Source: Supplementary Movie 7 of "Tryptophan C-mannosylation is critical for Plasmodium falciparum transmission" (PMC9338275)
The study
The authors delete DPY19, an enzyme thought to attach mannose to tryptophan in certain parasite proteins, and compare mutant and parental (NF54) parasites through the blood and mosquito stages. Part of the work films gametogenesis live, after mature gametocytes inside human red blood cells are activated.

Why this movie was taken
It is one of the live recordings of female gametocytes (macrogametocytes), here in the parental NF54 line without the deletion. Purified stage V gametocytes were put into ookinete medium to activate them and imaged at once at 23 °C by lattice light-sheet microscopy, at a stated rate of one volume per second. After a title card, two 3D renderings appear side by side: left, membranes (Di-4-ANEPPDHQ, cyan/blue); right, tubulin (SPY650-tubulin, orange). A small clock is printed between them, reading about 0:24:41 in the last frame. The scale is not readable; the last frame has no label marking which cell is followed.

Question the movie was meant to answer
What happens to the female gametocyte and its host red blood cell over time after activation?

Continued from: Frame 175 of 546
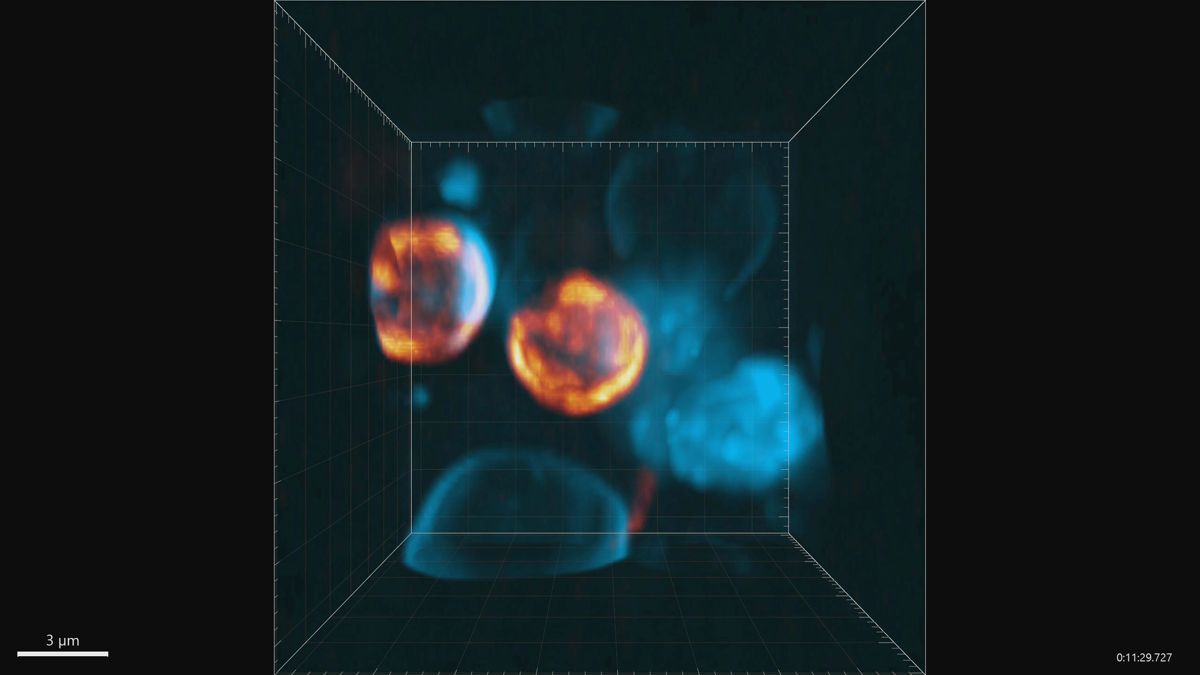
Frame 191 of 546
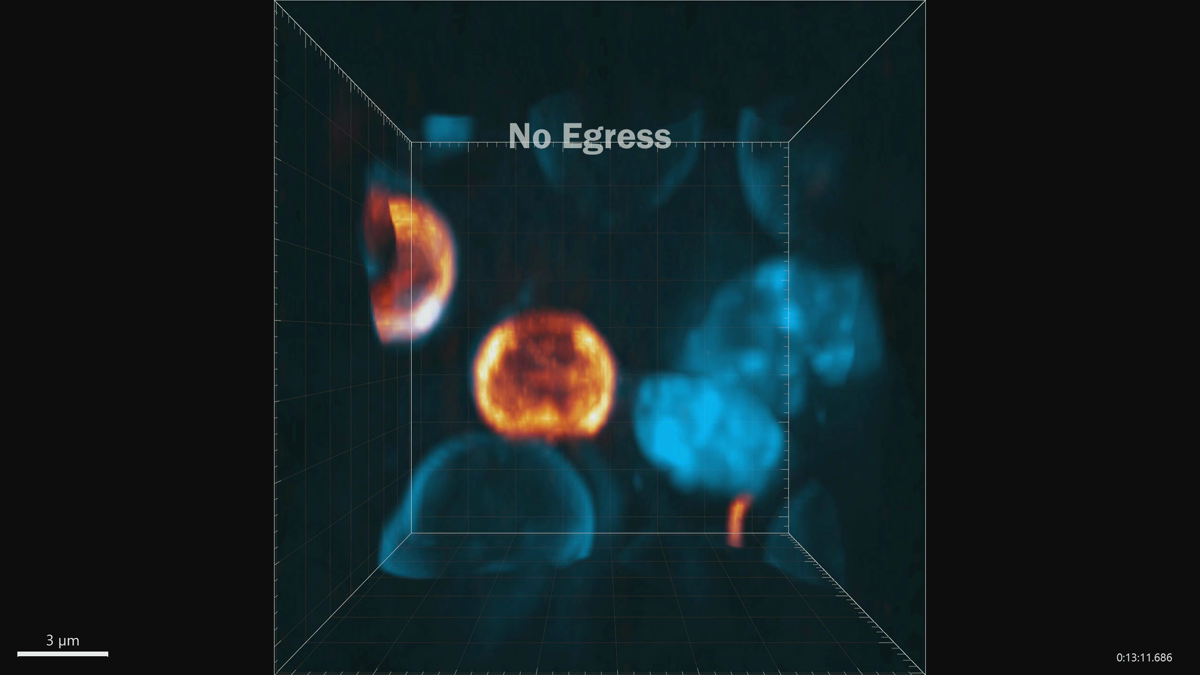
The female remains rounded with no visible egress at 13:11, more than seven minutes after becoming nearly spherical, and the authors now label her "No Egress". The block therefore lies downstream of shape change. Possible causes include poor discharge of egress vesicles, an intact vacuole membrane, or a red cell membrane that never opens; the frames cannot separate these. She stays about 4.5 µm across with strong cortical SPY650-tubulin. By 13:11 her outline is slightly barrel-shaped, with tubulin concentrated along two opposite sides, probably a new view of the same separated microtubule sheets.

The second gametocyte contrasts with her. Its thick Di-4-ANEPPDHQ cap swings from its side to its underside as the cell turns, so the cap is attached to it, and the rest of its surface carries much less membrane signal. This fits red cell membrane that has opened and is retracting, although part of the cell is cut off.

The membrane-rich cells draw clear of the labelled female by about 12:29, confirming that they were neighbours. The tubulin rod stays beside them from about 11:47, which weakens my suggestion of a freely swimming male gamete; a tethered gamete or microtubule debris fits better.

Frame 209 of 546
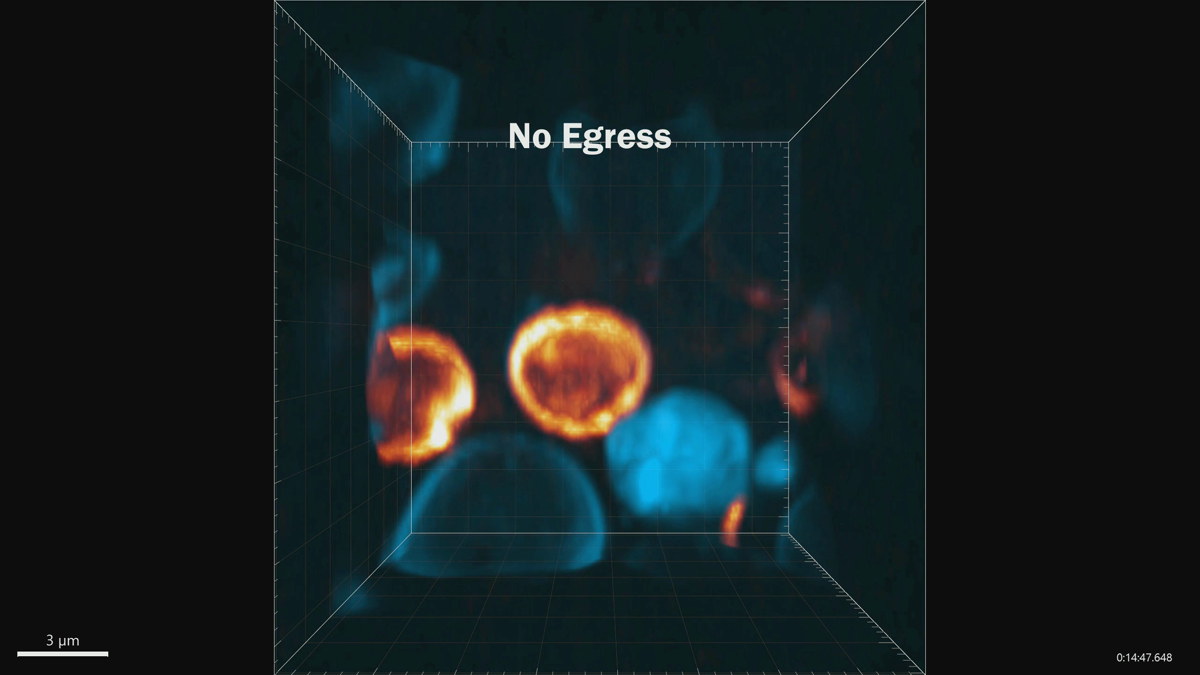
The female is still rounded and unegressed at 14:47, about nine minutes after becoming nearly spherical, while the second gametocyte appears to shed its membrane cap beside her. At about 14:05-14:23 the cap lies on the far side of that parasite, joined to membrane extending beyond it. By 14:35 the cell has moved out of it: its visible edge is only faintly stained, and membrane trails from its upper edge. This is probably its red cell membrane, opened and peeled back in one piece. Membrane debris passes nearby and the cell is cut by the volume's edge, so I am fairly sure, not certain.

The labelled female stays about 4.6 µm across with strong cortical SPY650-tubulin, and no membrane gathers on her. As she turns, a tubulin-rich knob shows on her underside at 13:29-13:41 and a notch opposite it at 14:17. By 14:47 she presents a nearly continuous ring, so the barrel shape at 13:11 was probably a view of her uneven cortex.

A curved tubulin filament shows at the volume's edge at about 14:05, and a wavy one, at least 6-7 µm long, lies beside her at 14:29-14:35 before breaking into scattered signal by 14:47. Its length, bends and brief appearance fit a motile male gamete or exflagellating axoneme. The short rod stays in place; whether the two are connected cannot be seen.

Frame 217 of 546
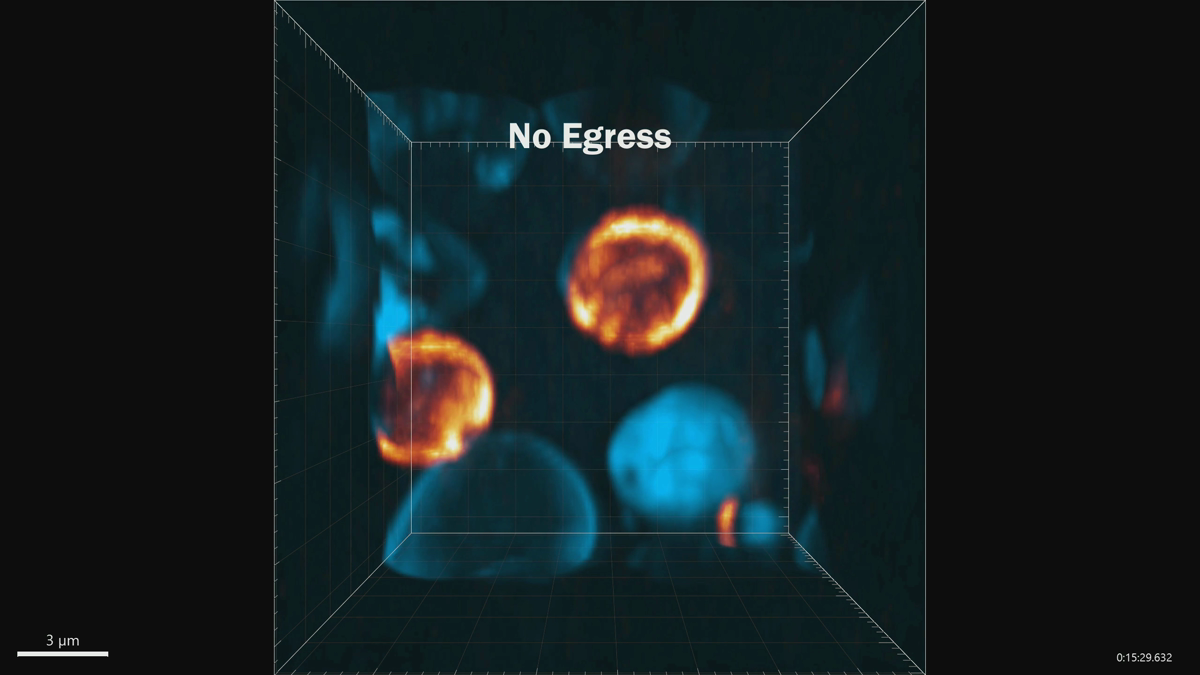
The female is still a rounded, unegressed cell at 15:29, almost ten minutes after becoming nearly spherical, and she is moved without being freed. She shifts about 3.5 µm away from the membrane-rich cell while staying about 4.6 µm across. A thin Di-4-ANEPPDHQ fringe hugs one side of her from 14:53 and travels with her, so it is her own and not a neighbour's. It may be closely fitting host membrane, although the parasite's own surface would look similar. No visible opening appears in it.

The second gametocyte remains round and keeps its cleft, but its visible edge has lost the strong membrane signal it carried earlier. A thick stained fold holding small rounded bodies now stands at its upper edge, probably the retracted red cell membrane still attached there.

A curved tubulin filament is visible again near the female at 14:53, followed at about 15:05 by short pieces and a diffuse glow beside the second gametocyte, gone by 15:23. This changing signal supports a motile male gamete, which may have pushed her, although flow could also do so.

Her cortical SPY650-tubulin stays strong. The streak across her face is probably a microtubule sheet turned into view, not a new internal structure.

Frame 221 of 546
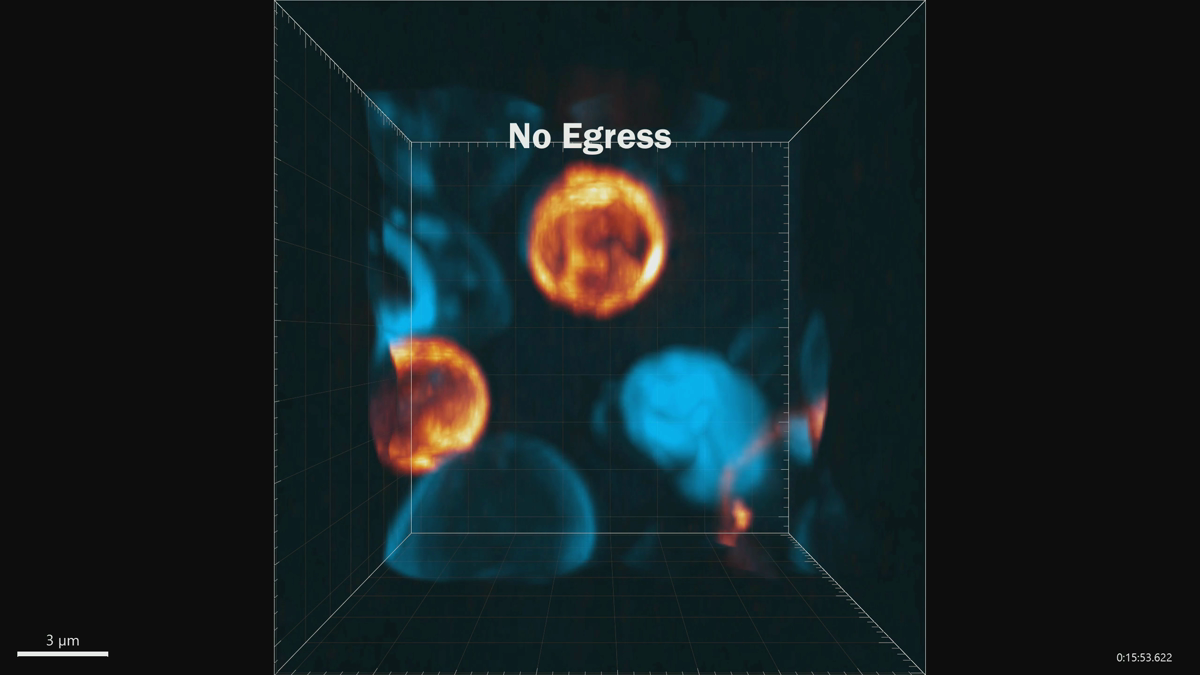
The female remains a rounded, unegressed cell at 15:53, carried almost 2 µm further from the membrane-rich cell without being freed. She stays about 4.6-5 µm across with strong cortical SPY650-tubulin. The streak across her face gives way to bright patches separated by dark gaps, consistent with separate microtubule sheets turning into view. A thin Di-4-ANEPPDHQ fringe still follows parts of her edge with no visible opening, whether it is host membrane or her own surface.

Beside the second gametocyte, the thick stained fold spreads into an open arc with a fainter layer outside it, still meeting that parasite's upper edge. This looks like retracted red cell membrane curling open.

Tubulin signal at the far edge at 15:35 is followed by 15:47 by a bent filament about 6 µm long, curving past the membrane-rich cell, probably a male gamete or axoneme. It ends where the short rod had lain, so the rod may be part of the same structure, or the two may overlap. The membrane-rich cell becomes lobed on that side, perhaps pushed by the filament, though rotation or an overlapping fragment could look the same.

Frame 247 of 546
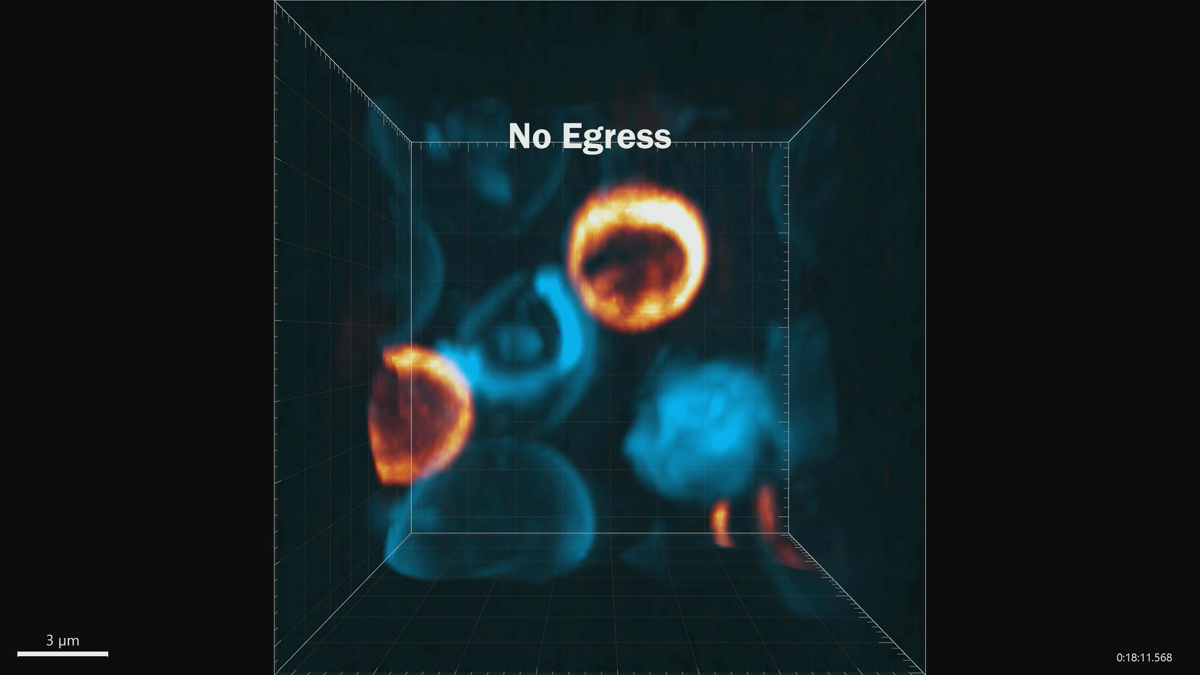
The female is still a rounded, unegressed cell at 18:11, more than twelve minutes after becoming nearly spherical. She stays about 4.6-4.8 µm across, but her cortex now looks clearly lopsided: SPY650-tubulin forms a broad bright crescent over one side, facing a tubulin-poor hollow. The hollow is wide at 16:41, narrows to a slit by 17:47 and is wide again by 18:11, so rotation probably explains most of this, with microtubule sheets gathered on one side, though slow rearrangement is possible.

The thick, open Di-4-ANEPPDHQ-stained arc, with a fainter outer layer, swings across from beside the second gametocyte until its free end reaches the female without deforming her. Its other end stays at the second gametocyte's edge. It lacks tubulin and holds a small round body, so it is most likely the red cell membrane that parasite has peeled off, curled into a cup, with vesicles or residue inside. It is not an opening in the labelled female's envelope. A damaged red cell that drifted against both parasites is the main alternative.

The long filament is gone by 16:59, leaving the short rod and a dimmer piece of tubulin at the volume's edge, while the membrane-rich cell loses its lobe, consistent with a filament having pressed on it.

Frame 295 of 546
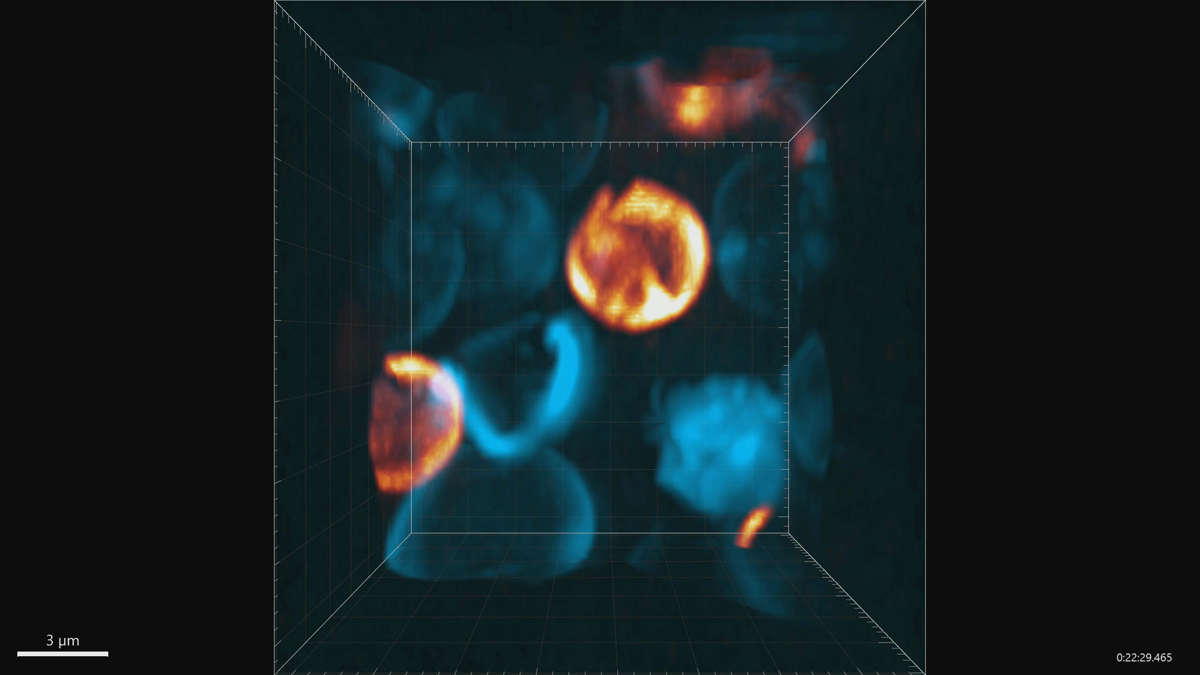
The female is still a rounded, unegressed cell at 22:29, about seventeen minutes after becoming nearly spherical. She is carried against the membrane-rich cell by 20:17 and shifts about 3.5 µm back by 20:59, yet leaves no Di-4-ANEPPDHQ-stained envelope behind.

Her cortical SPY650-tubulin stays strong but looks more broken: a ragged notch appears on one side by 19:35, and by 22:29 a slit with an overhanging edge lies beside large dark gaps. She alternates between barrel-shaped and round as she turns, so these may be known breaks between microtubule sheets seen from new angles, although slow fraying of the corset is possible. Her own host membrane cannot be followed beside this signal.

The tubulin-free membrane cup widens into a thick-ended U by 20:59-21:41, then narrows to a V. One end stays against the second gametocyte while the free end flexes, as expected of an opened red cell membrane still attached to the parasite that left it. It was open before the labelled female touched it. Blurred tubulin at the volume's edge, seen at 18:53 and again by 22:29, could be passing male gametes or other parasites.

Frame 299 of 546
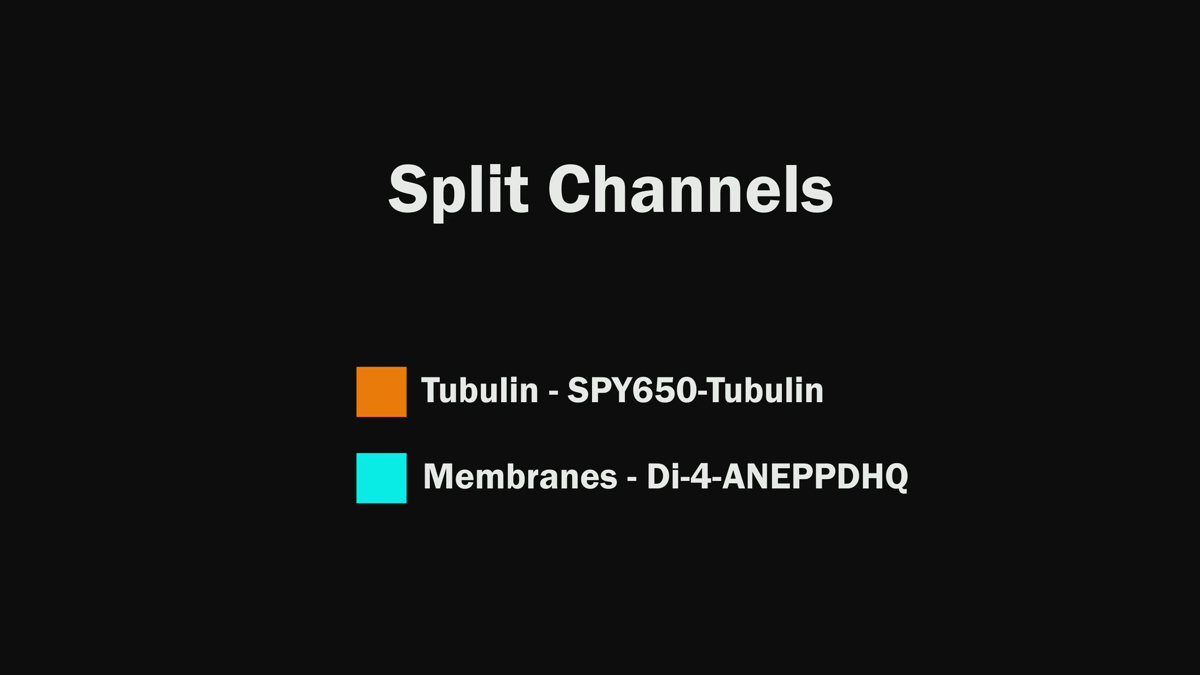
The female ends the merged recording still rounded and without any visible egress: at 22:35, about seventeen minutes after becoming nearly spherical, her size, notch and strong cortical SPY650-tubulin are unchanged from six seconds earlier. She has thus separated two parts of activation, completing the shape change without visibly shedding a host membrane. In other work at 25 °C, egress of rounded gametes reaches a plateau 10-15 minutes after induction (PMC4194377), so 23 °C alone is a weak explanation. She is late by that standard, although a slow cell cannot be fully told from an arrested one. The second gametocyte, in the same field, probably opened its red cell membrane and peeled it back.

Tubulin signal masks most of her own membrane in this view, so that she is still enclosed rests largely on the authors' label and on the lack of any shed envelope. The card now announces the two channels separately. Di-4-ANEPPDHQ alone could show whether a membrane surrounds her, although parasite, vacuole and red cell membranes lying close together may still not be resolved. SPY650-tubulin alone could show whether her corset breaks up slowly or only turns.

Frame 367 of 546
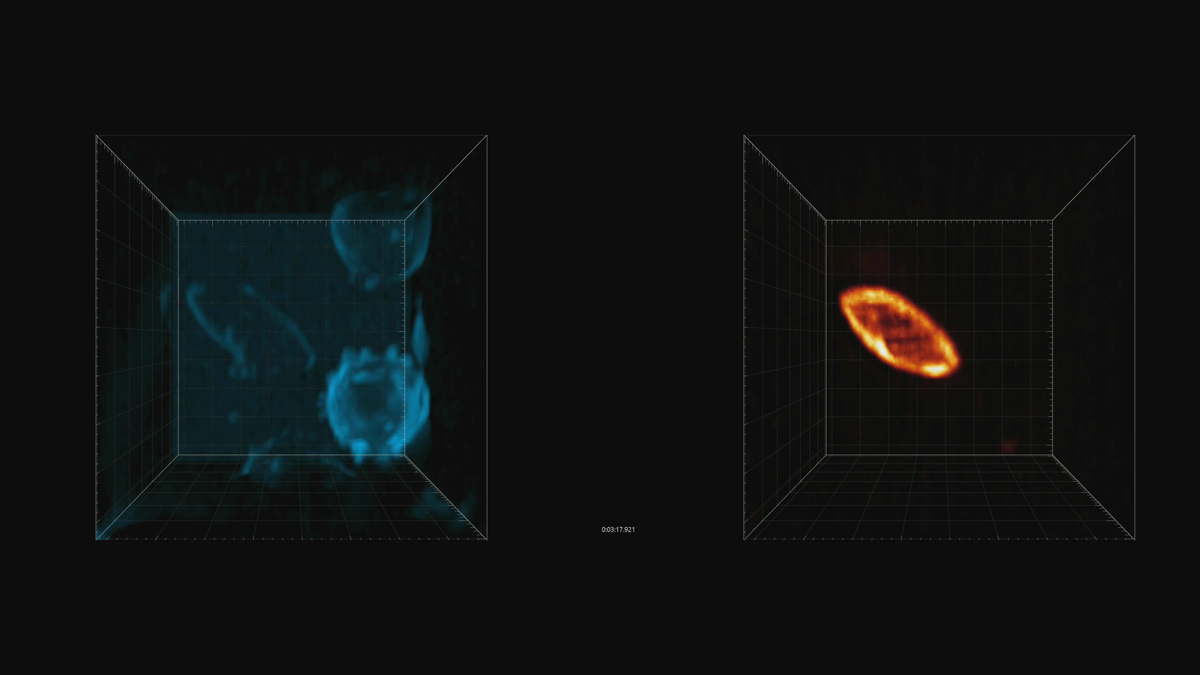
The recording restarts with the channels separated, and it shows the female before and at the start of rounding, lying within a close-fitting, partly slack membrane envelope. At 0:36 both red cells stain with Di-4-ANEPPDHQ but have no matching SPY650-tubulin, supporting my reading that they are uninfected. By 1:48 the elongated female is in view, and a faint membrane outline follows her tubulin-rich cortex.

Between about 2:30 and 3:18 two Di-4-ANEPPDHQ arcs flank her long sides, one standing a little away from her cortex and running past her tip, with small tags. This is probably slack red cell membrane, perhaps with vacuole membrane beneath, as expected of a host cell stretched over a longer parasite. Its stain is about as strong as that of the smooth uninfected cell. The gaps at her ends do not prove rupture, since thin membrane stains weakly. Slack membrane was thus present before most of the rounding and could supply the fold seen later.

Her corset remains strong and she is already shorter, consistent with early rounding, although turning contributes. Small tubulin-poor patches already lie inside her outline, so the later dark band need not have been created by rounding; an excluded organelle becomes more plausible.

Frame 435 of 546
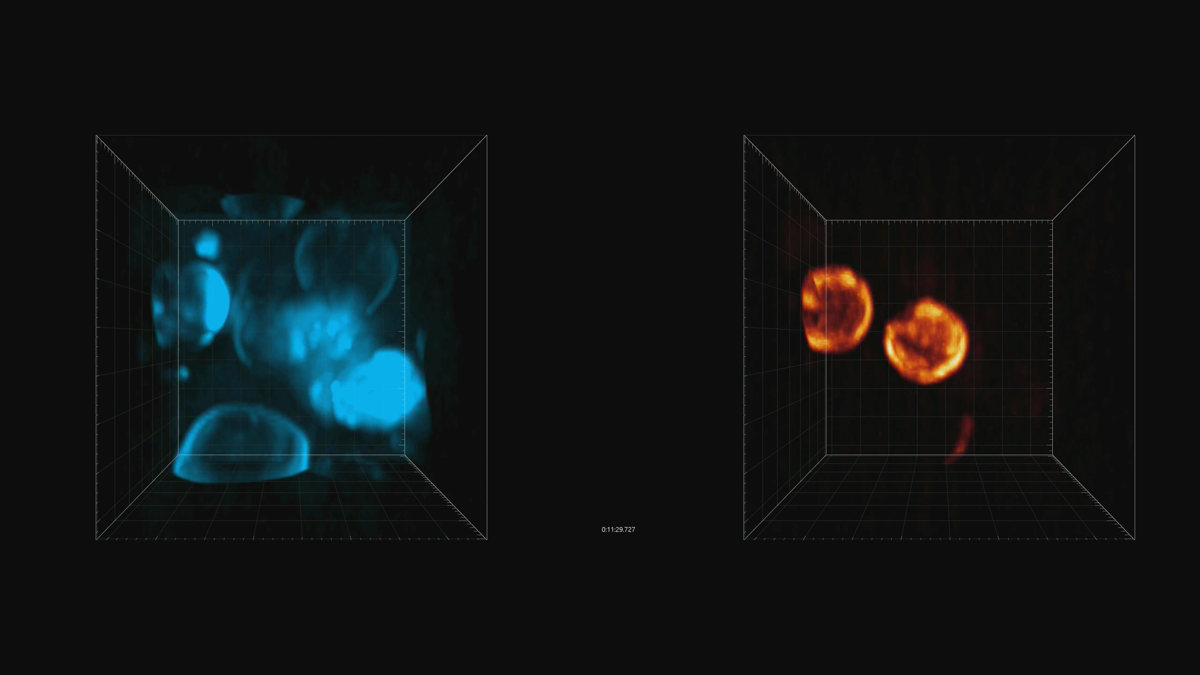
The female rounds up without losing the thin membrane around her, while her neighbour's thick envelope opens to one side. As she shortens, slack membrane gathers into a narrow fold about 3 µm long, standing off one end at 4:30-4:48, and by about 6:00 it lies against her as a short flap. A Di-4-ANEPPDHQ outline follows her new shape, strongest on her flanks and close to background elsewhere. It travels with her through 10:10 and stays about as faint as an uninfected red cell's rim. This fits closely applied red cell membrane, but her own surface could contribute, and small pores would be missed. By 11:29 the membrane-rich neighbour overlaps her and hides much of the outline.

The second gametocyte behaves differently. From about 8:24 to 9:42 its envelope is a complete ring, two to three times brighter than hers in the strongest frames. By 11:29 the stain is a thick cap over one side, and much of the rest is thin or bare. Its host membrane has therefore probably opened and drawn back, after an interval of poor view around 10:30-11:00.

Strong cortical SPY650-tubulin persists in both, with the female's dark gaps still shifting as she turns. Cortical tubulin loss therefore is not obviously needed for the neighbour's membrane to open.

